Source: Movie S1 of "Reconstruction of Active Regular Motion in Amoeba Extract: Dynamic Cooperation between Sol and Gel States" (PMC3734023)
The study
The authors work with the large free-living amoeba Amoeba proteus. They prepare a cytosolic extract and an actomyosin fraction from the cells, study them outside the cell, and compare them with living cells. The general subject is how cytoplasm changes between a fluid (sol) and a stiffer (gel) state during amoeboid movement.

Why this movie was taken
It is the living-cell reference, showing normal locomotion of an intact, untreated amoeba. Cells were cultured in a simple salt medium, fed Tetrahymena and starved for at least 2 days before use. One cell is shown in a single greyscale panel. The imaging mode is not stated for this movie; it looks like transmitted light, and no fluorescent marker is mentioned. Particles in the cytoplasm can be used to follow its motion. The movie plays at normal (real-time) speed; there is no printed clock, and the frame interval and total duration are not given. Scale bar 50 µm.

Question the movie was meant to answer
How do the cytoplasm and its particles move in different parts of a living amoeba during locomotion, and how does the cell's outline change?

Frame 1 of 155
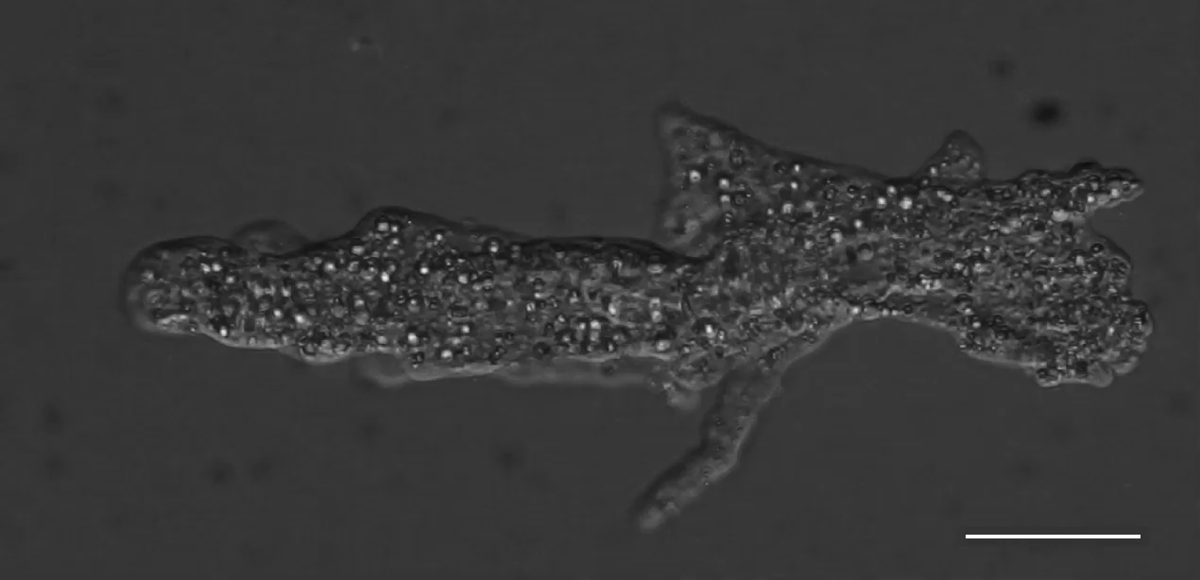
This *Amoeba proteus* is a single giant cell, about 300 µm long, that crawls by turning its cytoplasm from gel to sol and back. In this species, a stiff, actin-rich ectoplasmic tube surrounds fluid endoplasm. Myosin II contracts the actin cortex beneath the membrane, and the pressure is thought to drive endoplasm into advancing pseudopodia. There it spreads outward and gels onto the tube wall, while gel at the rear loosens and rejoins the stream. Where the main force arises, in the tail, along the cortex or at the front, has long been debated.

The cell already looks polarised. One end is a broad, smooth, rounded pseudopod with a thin particle-free rim, probably the hyaline cap of the leading front. The opposite end is knobbly and folded, as expected of a uroid, where contracting cortex gathers surplus membrane. Several side projections persist, including a long, slender one with few large granules; a still image cannot show whether they are growing or being withdrawn.

Refractile granules, probably crystals and vesicles, fill the body and serve as natural flow tracers. Their movement will test the scheme: particles should stream in the fluid core, stay nearly still in the gelled wall, and be remobilised at the rear. Direction and flow remain inferences for now.

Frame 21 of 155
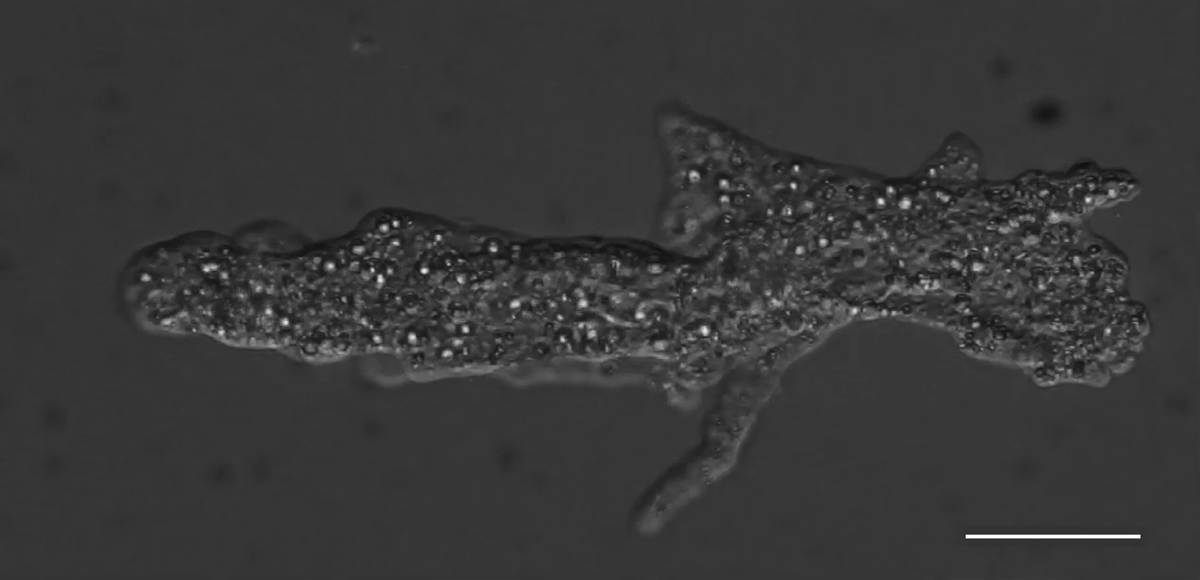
The amoeba is streaming endoplasm toward the front through a wall that stays still, which is the first direct support here for a fluid core inside a gelled tube. In the mid-trunk a bright core granule travels about 8 µm frontward, and several others cover 4–6 µm. Granules in the shoulder-like bulge and along the opposite flank move by less than about 0.1 µm, as if embedded in cross-linked actin gel. The stream reaches far back: granules in a lane ahead of the uroid also move frontward, at roughly half the top trunk speed (about 0.2 against 0.4 µm per frame).

The uroid and its tips draw in by just under a micrometre as one block, and one shoulder of the front swells by a little over a micrometre. Cytoplasm is thus moving from rear to front, but this does not show whether tail contraction pushes the stream or events at the front draw it forward. The slender projection neither grows nor shortens noticeably, so it is probably a stable, gelled extension for now.

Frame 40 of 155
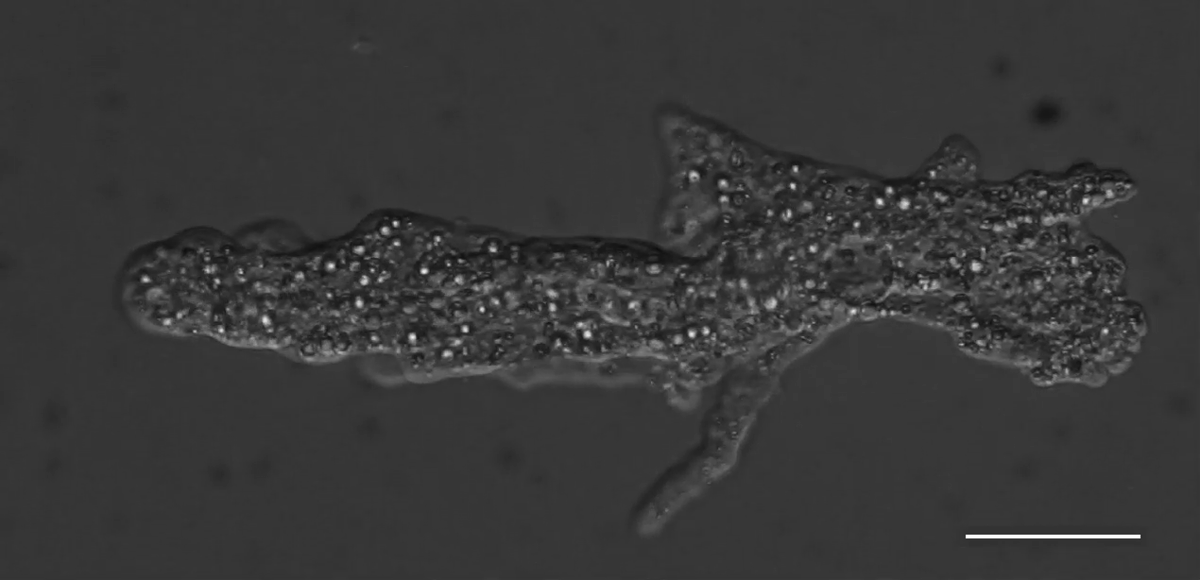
The amoeba continues to run fluid endoplasm through a fixed ectoplasmic tube, and the boundary between the two shows clearly in the long trunk behind the front. Two bright core granules each travel about 9 µm frontward, while granules in the shoulder-like bulge and along the opposite flank keep almost exactly the same positions. Such a sharp mechanical difference over so few micrometres fits cross-linked actin gel surrounding sol, although simple distance from the membrane could also slow flow near the wall.

Inside the front, moving granules slow down and most of them veer toward the shoulder that is swelling, which gains about another micrometre. The stream is therefore probably filling that shoulder rather than only the tip, whose rim advances by less than a micrometre. The uroid draws in by a similar, small amount, so endoplasm travels about ten times farther than the outline. The side projections hold their shape, probably as gelled extensions. Gelation at the front and loosening at the rear are not yet visible.

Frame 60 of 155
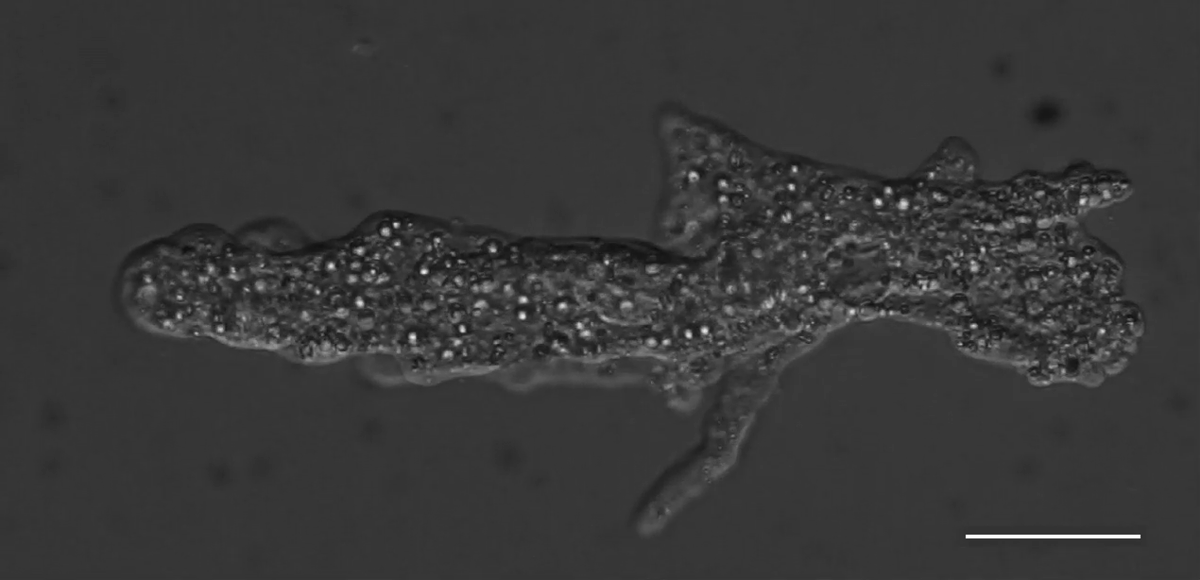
The amoeba keeps its gelled tube in place while endoplasm moves inside it, and the wall appears to enclose the stream above and below as well as at the sides. Two core granules travel 8–9 µm frontward, yet within the breadth of the same stream other granules stay put, as do those in the shoulder bulge and lower flank. The still ones are probably embedded in wall gel above or below the stream, so distance from the side membrane alone does not explain their stillness.

At the front edge of the uroid, one granule now moves frontward about 2 µm while the uroid's own granules shift by less than 1 µm. It may be passing from the contracting rear gel into the stream, a first hint of recruitment there, though it could always have been in slow fluid. The front rim advances by less than about a micrometre and the uroid's tips draw in by roughly one. This cannot separate tail squeezing from events at the front. The side projections keep their shape, and gel forming at the front is not resolved.

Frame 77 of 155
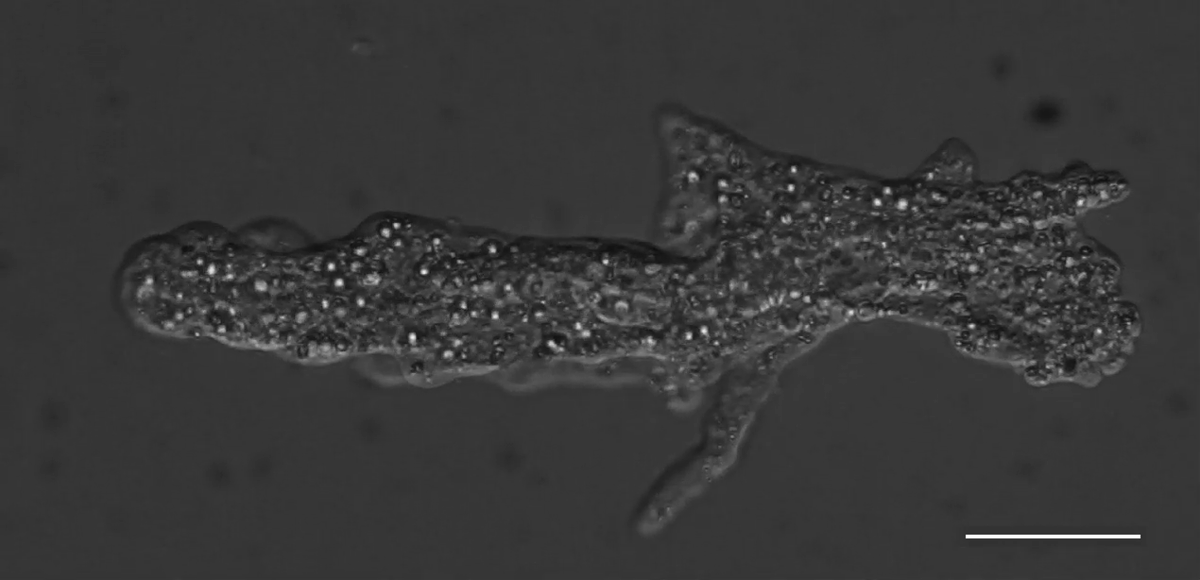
The amoeba is still keeping fluid and gelled cytoplasm side by side, and much of the trunk's visible granule population belongs to the gel. Granules in the shoulder bulge, along the lower flank and at several points across the trunk hold their spacing, while core granules pass among them toward the front, the farthest by 7–8 µm. This strengthens the idea of wall gel above or below the stream.

The granule leaving the front edge of the uroid gains speed, to about 0.15 µm per frame, three to four times the rate at which the uroid itself draws in. That fits rear cytoplasm being drawn into the stream, although loosening of the gel around it is not itself visible. The front rim barely moves, its shoulder swells by just under a micrometre, and the uroid tips draw in by about one. Because the movie runs in real time, such small steps probably reflect a brief interval rather than a stalled cell. The side projections keep their shape apart from the small one near the uroid, which is slowly shortening.

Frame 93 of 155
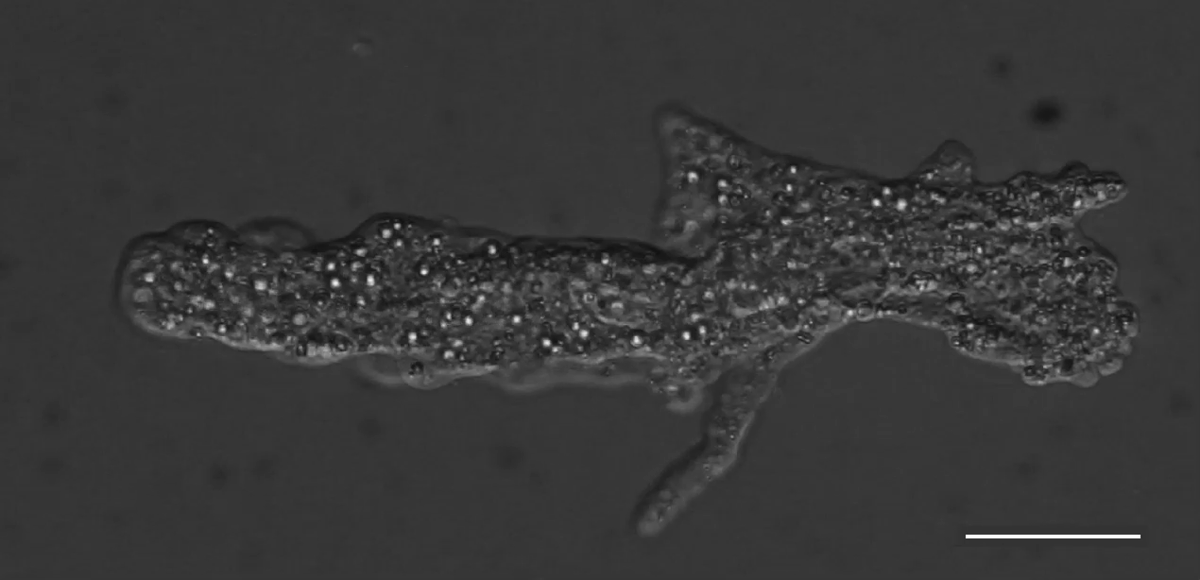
The amoeba keeps its trunk wall gelled while the cytoplasm just behind the leading rim is carried forward and sideways into the swelling shoulder. In the anterior trunk, one bright granule near the shoulder bulge does not move at all, but a neighbour about 5 µm away slides roughly 1 µm frontward. Nearer the tip, another granule stays put for about half the interval, then shifts about 3 µm forward and toward the swelling shoulder, as most moving granules there do. Stillness therefore need not mean permanent attachment; the gel at the front may be weaker or still forming.

Farther back, core granules stream up to about 9 µm, but those behind the tip cover only 4–6 µm, and granules inside the tip barely move. They could be slowing as endoplasm spreads and begins to gel, but slow flow at a blind end would look similar. The uroid's tips draw in by about a micrometre, consistent with continued frontward transfer. The wedge and slender projections stay stable.

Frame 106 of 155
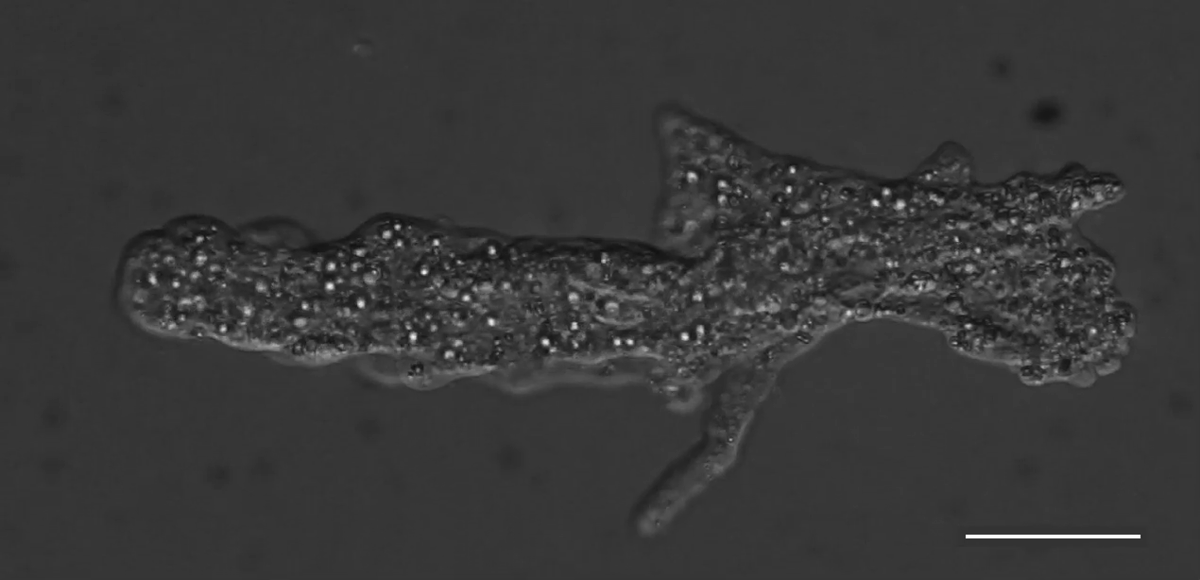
The amoeba's stream quickens: one core granule travels 10 µm toward the front in this short interval, more than in any longer one so far, while most of the trunk wall stays gelled. The uroid draws in slightly faster at the same time, so its contraction and the stream are probably coupled, though which leads cannot be told.

In the anterior trunk, the granule near the shoulder bulge and one about 10 µm farther from the membrane stay put throughout, while their neighbour slides another 1.5 µm frontward. A bright granule about 11 µm behind this group keeps its place until about mid-interval, then disappears from it, and a pale vesicle is left there. It may have been released into the stream, perhaps because actin cross-links turn over where gel meets flow, or it may simply have changed depth.

The rim gains less than a micrometre, the swelling shoulder over one and the uroid's tips draw in by nearly one. The wedge and slender projections stay fixed. Gelation at the front remains unresolved.

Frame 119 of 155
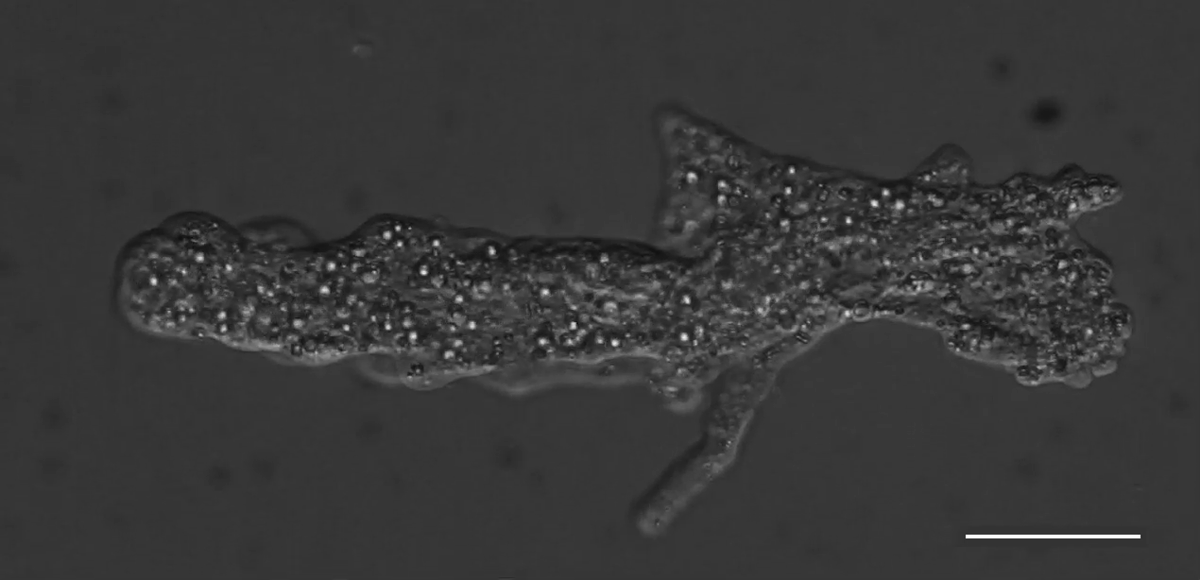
The amoeba's wall gives up a granule to the stream. In the anterior trunk, a bright granule that has kept its place since the start of the movie holds until just past mid-interval, then starts moving frontward and covers about 2.5 µm by the end, dimming as it goes. Nearby, one granule by the shoulder bulge does not move, and its neighbour slides about 1.5 µm frontward in even steps. Granules in the bulge and along the opposite flank keep their positions, so the cell has not simply drifted. The likeliest reading is that weakly cross-linked actin bordering the stream yields and then lets go under its drag, or that the stream has widened locally; the gel itself is not visible.

Core granules farther back travel 6–8 µm, and both the stream and the uroid's retraction are a little faster than earlier. The front advances by less than a micrometre, its shoulder swells by about one, and the uroid draws in by nearly one. The wedge and slender projections hold their shape. Gelation at the front remains unresolved.

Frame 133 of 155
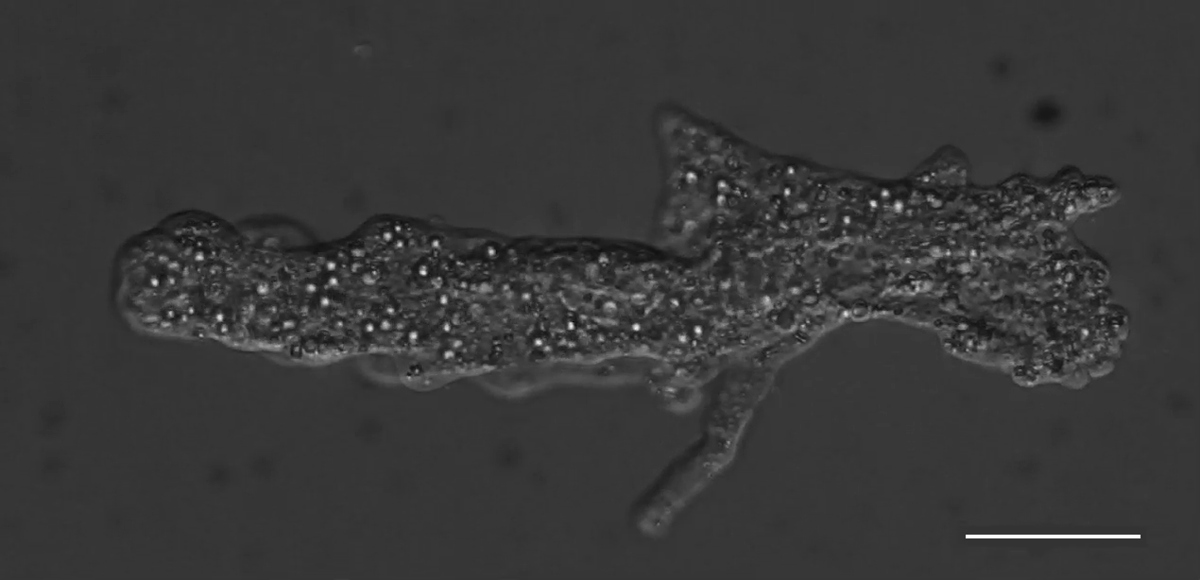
The amoeba's stream now carries off the granule that the anterior wall released: it dims, brightens again and ends about 8 µm farther frontward. It draws level with two other bright granules just frontward of the shoulder bulge, which creep about 4 and 2 µm toward the tip in small, steady steps. A pale vesicle, a bright granule a few micrometres away and the bulge granules stay put, so the whole cell has not drifted.

The cytoplasm therefore shows a range of mobilities, from fixed wall through slow creep to a core in which granules travel 6–8 µm over the same interval. Creeping granules may sit in weakly cross-linked actin that the faster stream drags along, or in slow fluid near the wall.

The uroid draws in by about a micrometre, at its fastest rate so far or close to it, while the stream stays fast. The front gains less than a micrometre and the wedge and slender projections hold. A lobe of cytoplasm under the trunk, out of focus, also continues to bulge slightly. Loosening of gel at the rear is not seen directly.

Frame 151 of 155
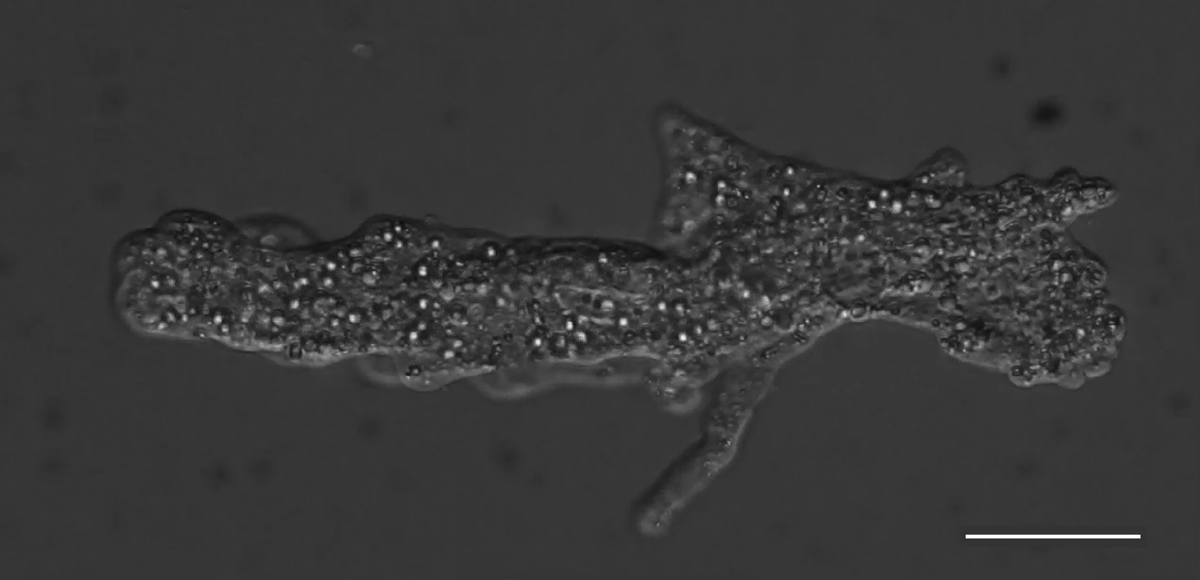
The amoeba's intermediate layer between sol and gel also appears in the mid-trunk, where part of it may now be stiffening. Beside the wedge-shaped projection, one bright granule moves roughly 4 µm frontward, covering about two-thirds of that distance in the first third of the interval and then almost stopping. Several granules around it stay put throughout, so it moves relative to its surroundings rather than with the whole cell. Probably, weakly cross-linked actin at the edge of the stream is dragged forward until new cross-links or neighbouring wall gel hold it. A drop in local flow, or the granule drifting into slower fluid near the wall, could produce the same slowing.

The core still flows, with granules travelling 7–8 µm frontward, but a little more slowly per frame than before. The uroid's retraction eases at about the same time, which again suggests that the two are coupled. The front gains less than a micrometre, the uroid draws in by about one, and the wedge and slender projections hold. The source of the driving force remains open.

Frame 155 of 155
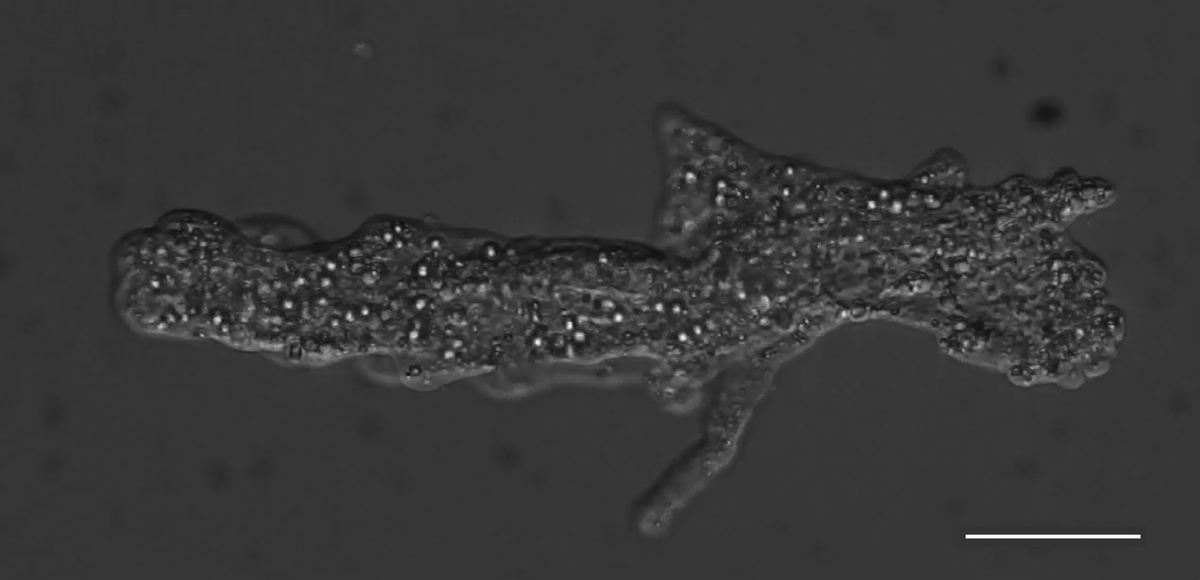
The amoeba's endoplasm is still streaming frontward as the movie ends. In these few frames core granules in the trunk travel about 1.5–2 µm. Behind the tip, bright granules move at clearly different rates: one covers about 2 µm while others within about 15 µm of it cover only 0.5–1 µm, and a nearby granule, the shoulder bulge and the lower flank do not move. Neighbouring granules thus range from streaming to creeping to fixed, as expected if some lie in the core, some in yielding or slow material at its edge, and some in wall gel above or below it.

The outline does not change measurably, as expected over so brief an interval.

Overall, the cell shows a stationary trunk wall, a frontward-streaming core, creeping material between them, and a tail end that draws in as the core flows. Gel forming at the front and gel loosening at the rear are not seen directly, and which end drives the flow remains unresolved.

